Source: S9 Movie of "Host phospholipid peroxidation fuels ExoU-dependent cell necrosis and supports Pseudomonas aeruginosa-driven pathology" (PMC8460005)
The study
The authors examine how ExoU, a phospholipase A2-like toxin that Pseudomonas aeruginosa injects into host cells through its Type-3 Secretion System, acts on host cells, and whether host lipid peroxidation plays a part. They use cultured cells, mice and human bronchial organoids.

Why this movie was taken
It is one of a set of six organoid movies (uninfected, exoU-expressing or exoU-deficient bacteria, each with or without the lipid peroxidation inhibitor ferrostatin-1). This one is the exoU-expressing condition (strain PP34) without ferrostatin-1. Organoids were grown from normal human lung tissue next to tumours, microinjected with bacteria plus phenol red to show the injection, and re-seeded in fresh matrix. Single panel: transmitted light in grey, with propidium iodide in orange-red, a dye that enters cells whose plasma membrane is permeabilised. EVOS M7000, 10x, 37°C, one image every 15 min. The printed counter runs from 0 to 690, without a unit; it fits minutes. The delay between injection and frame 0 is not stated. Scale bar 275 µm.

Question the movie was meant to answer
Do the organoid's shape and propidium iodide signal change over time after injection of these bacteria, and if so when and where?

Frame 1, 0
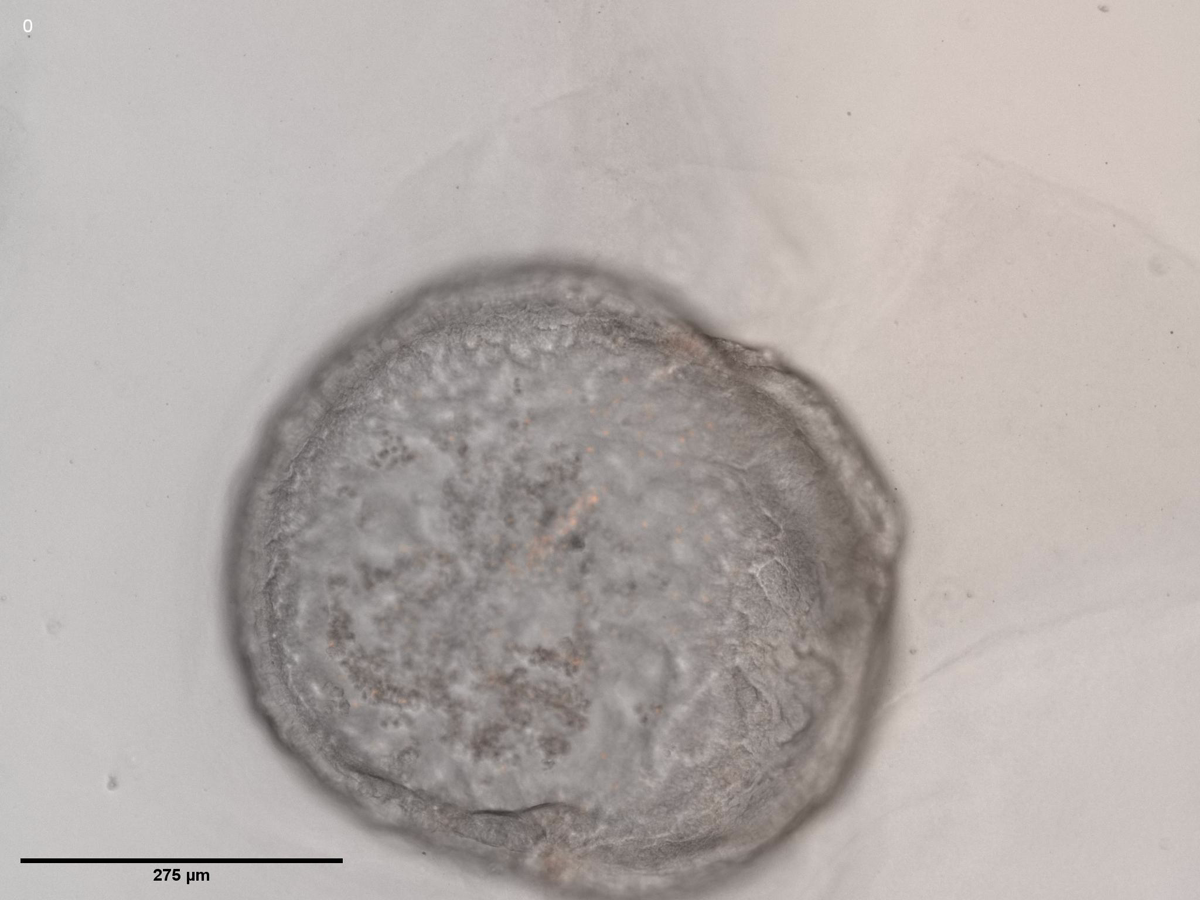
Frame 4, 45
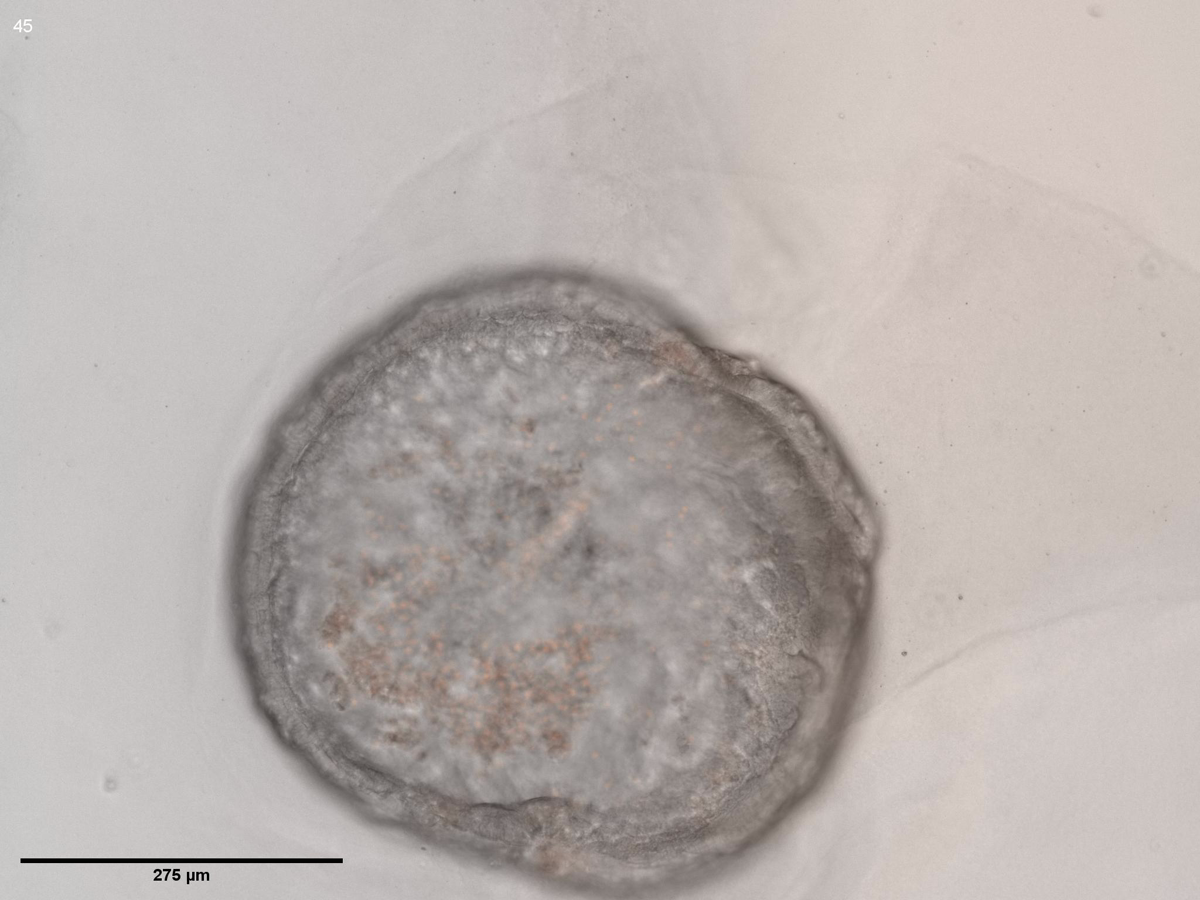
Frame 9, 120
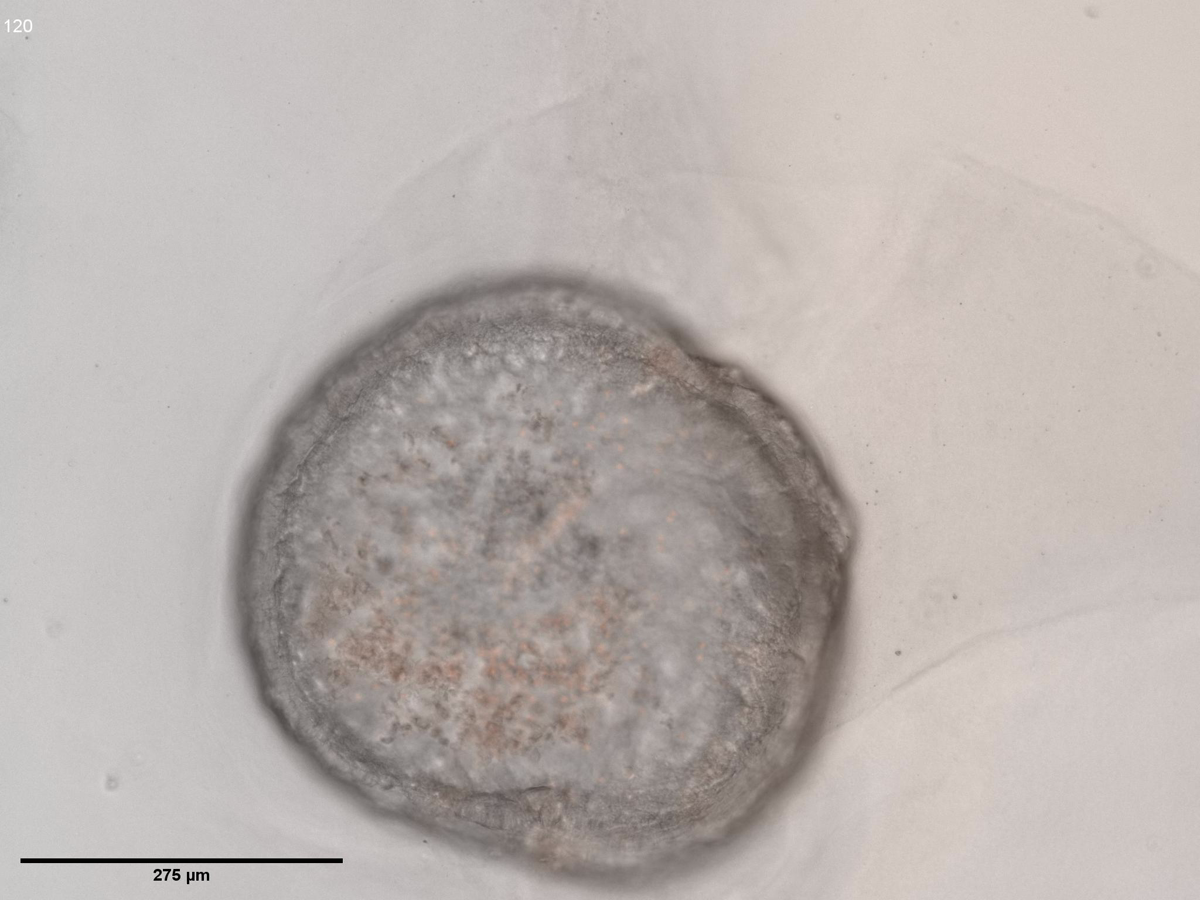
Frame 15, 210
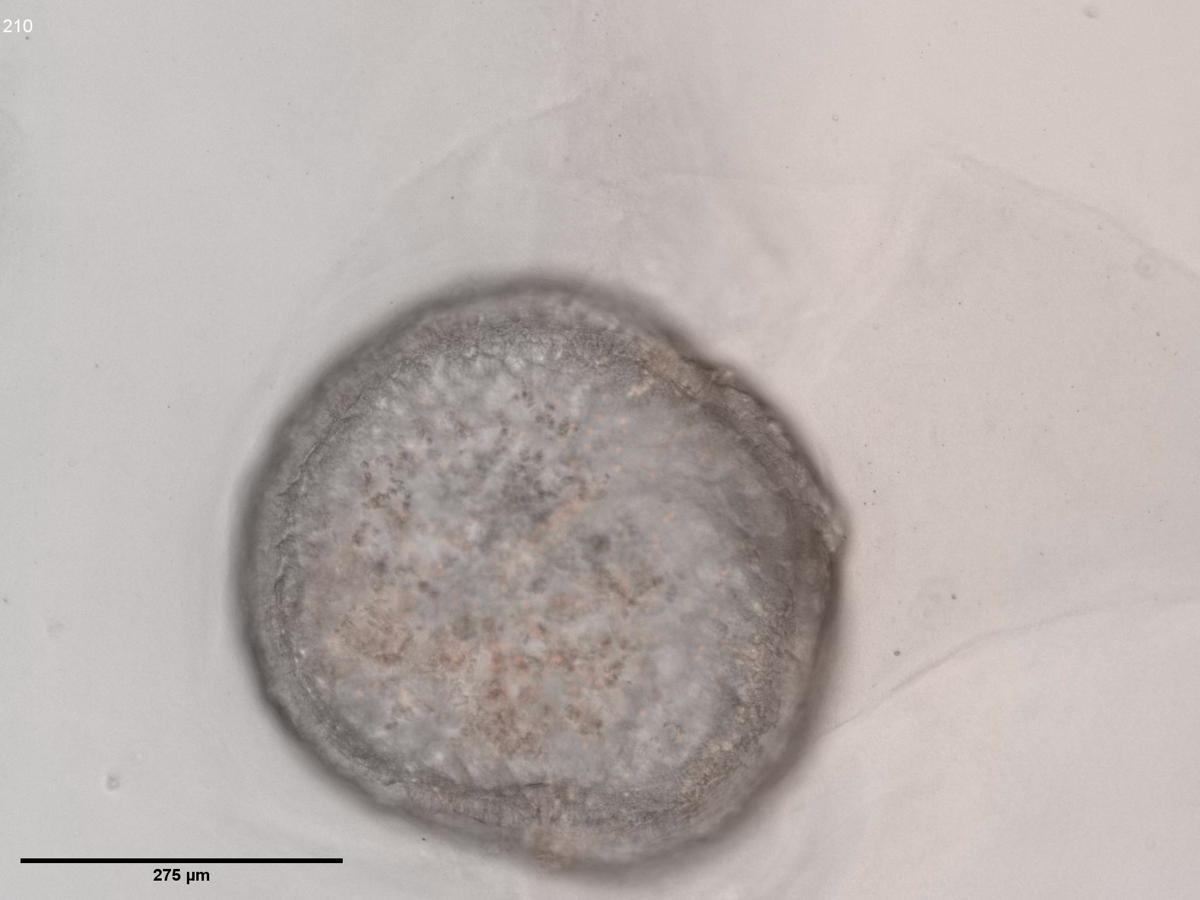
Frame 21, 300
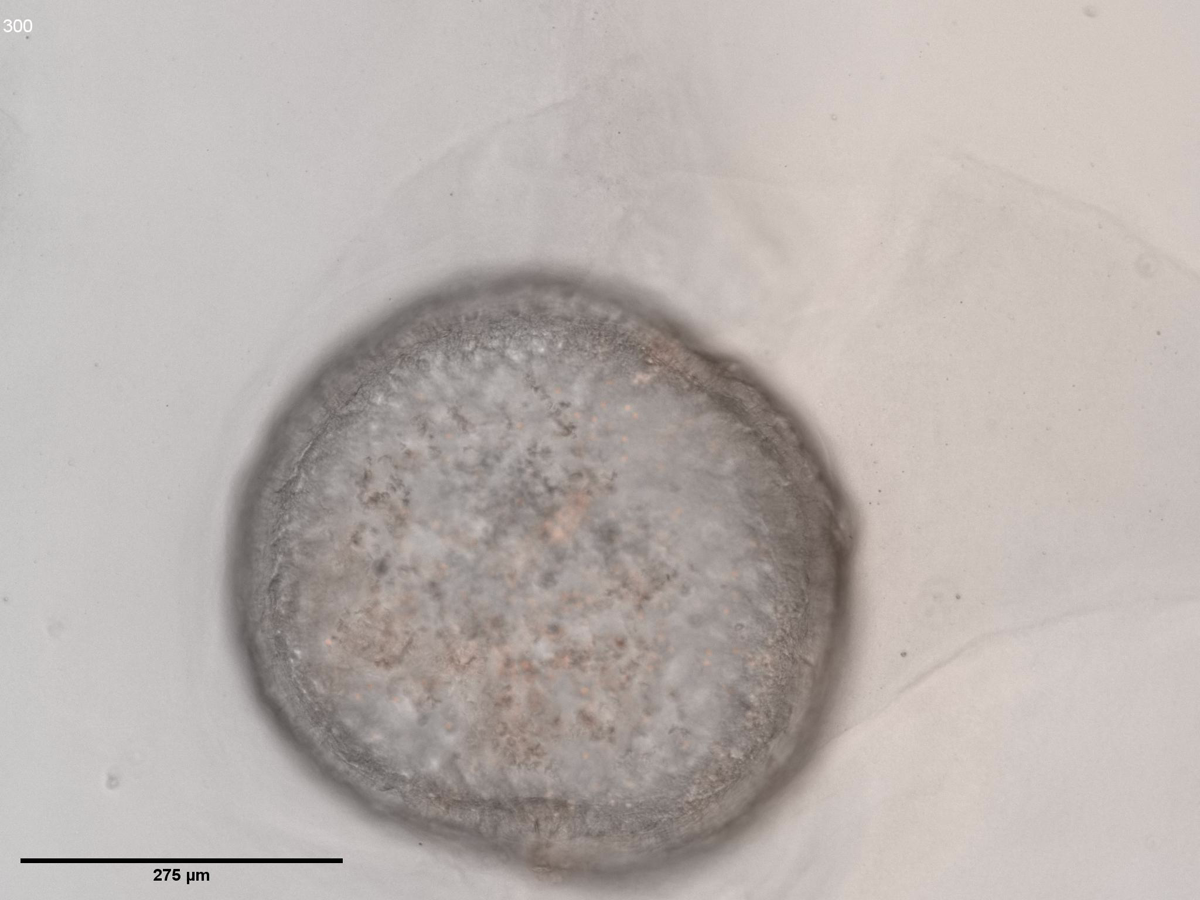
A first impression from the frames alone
The death ring's origin, the early labelled shoulder notch and the breach lie on roughly one line, possibly the needle track. Seen: at clock 0 a short oblique streak takes up propidium iodide. Its long axis points toward a notched shoulder that also carries faint label. The ring later opens around this streak and is first elongated along the same axis (clock 450-495). The neck of the outer mass joins the cyst at or near the same shoulder, and the mass lies roughly along the extended line. Inference: one injection wound may have set two later failures, acting as the seed for spreading epithelial death and as the weak point where the pressurised lumen bursts. Death would then start at the wound rather than at random sites of bacterial contact. Bacteria are known to bind more readily at exposed basolateral surfaces and wound edges in other epithelia. The alignment was judged by eye in projection and could be coincidence.

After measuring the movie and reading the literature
Spreading cell death starts at an early streak
In one infected mini-airway, the spreading ring of dying cells opened at a straight streak that was already dye-stained in the first image, and the cyst later burst roughly in the direction that streak pointed, but nothing in the movie shows whether a needle made the streak or caused either event.

One organoid, one ring and one burst were available, so no cause can be tested; no needle path is visible, and the organoid was moved to fresh gel after injection. Within that limit, the first reader's alignment is there, with unequal strength.

Strongest is the link between streak and ring. At clock 0 a straight streak about 100 px long already takes up propidium iodide. It keeps its place and a 42-49 deg axis, fades to about half its brightness, then brightens, thickens and opens into the ring at clock 300-330. The first patch is centred about 4 px from the streak's bright end. From frame 29 to 38 a polar fit puts the ring's long axis at 44-49 deg. This last point is softer: the ring is near 30 deg at frames 26-28, and a cruder threshold fit gave other angles.

The shoulder link is fair. The streak line meets the rim at 50-56 deg, where the outline is deepest at 54-57 deg; the dye lies at 60-66 deg. But a second fold at 267 deg carries nearly as much dye and shows no outer mass. Of four early dye-positive sites, only the streak seeded the ring.

The burst link is weakest. The cyst swelled until frame 32 and shrank as the mass appeared. First clear contact spans 30-53 deg, median 41, about 14 deg off the notch and 12 deg off the streak line. The mass first appeared away from the rim on a gel boundary visible since frames 1-6 at 44-49 deg, which explains the direction at least as well as a wound. The joint match arises in 0.3-1.4% of random draws, and a breach near the streak line alone in 13%, computed after the fact.

None of the five other organoid movies repeats the sequence, and there is no untreated exoU-positive replicate. Labelled patches in uninfected and exoU-deficient organoids did not spread, so dye-positive cells alone are not enough.

The source paper shows this organoid in Fig 4G but, in the passages read, describes only collapse and total dye. The nearest known result is that ExoU bacteria spare intact corneal sheets but kill outward from a scratch. What is seen here resembles that in one airway organoid. That the streak is a wound, that it caused the ring, and that a needle made it or set the burst are all inference.

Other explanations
These are not mutually exclusive.
1. Surrounding gel set the burst direction. A wedge-shaped boundary exists from frames 1-6, corner at 49 deg and stripe foot at 44 deg from the cyst centre; the outer mass first shows on it. It fits the neck (41 deg) better than the notch (55 deg) does. Against: gel may only shape fluid after it escapes. About 45% as main reason for the direction.
2. The streak is a fold, a line of shed or dead cells, or debris, not a needle wound. For: the wall is crumpled at the start and dark debris surrounds the streak. Against: it is straighter than the debris. About 50%; death could still start there.
3. Streak, notch and burst align by chance. For: n=1, chosen after viewing, 2D projection, ring axis not independent of the streak. Against: joint match 0.3-1.4% in simulation. About 30%.
4. Bacteria settled at one pole and death began where they were densest, with the streak incidental. For: ring near the centre of the projection. Against: the lower debris field did not seed a ring. Bacteria are not resolved, so untested. About 20%.
5. Artefact of drift, display scaling or uneven red background. Rejected: persists 20 frames with little motion after local background subtraction.

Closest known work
Nearest: PMC7886320 (opened). Confluent corneal cells resist ExoU bacteria; after a scratch, ExoU-dependent death starts at its border and propagates outward. Same: outward spread from a pre-existing defect. Differs: flat corneal monolayer, deliberate scratch, no lumen or burst. What is left as new: one example in a microinjected human airway organoid, with about 5 h before spread, and a burst in roughly the streak's direction (cause unknown).
PMC4816407 (opened): P. aeruginosa swarms to scratch wounds of airway cells near propidium-positive cells. Differs: about 30 min, no ExoU death front.
PMC10062669 (review, opened): adhesion and toxicity favour wound edges; infection propagates radially.
PMC10449475 (opened): mycobacteria in microinjected airway organoids; no puncture-site effect in the passages found.
PMC4699652 and PMC5158079 (not opened, abstracts): entry at division or extrusion sites; binding to dead extruded cells.
The searches found no report of an injection wound seeding death or bursting in an organoid.

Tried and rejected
Methods: background-subtracted red-minus-blue maps, weighted axis fits, polar ring fits, rim label profiles, circle fits, outer-mass segmentation, chance simulation. The threshold ring fit gave broken outlines at frames 29-33 and axes that disagree with the polar fit; both are reported. Outer-mass contact after frame 34 is contaminated by cyst motion and was not used. A darkening test of the first spot outside the rim was inconclusive because the cyst halo moved in. Other organoid movies were compared by eye with one red-excess map each, not by ring tracking. The macrophage movies were not opened; they have no lumen or injection.

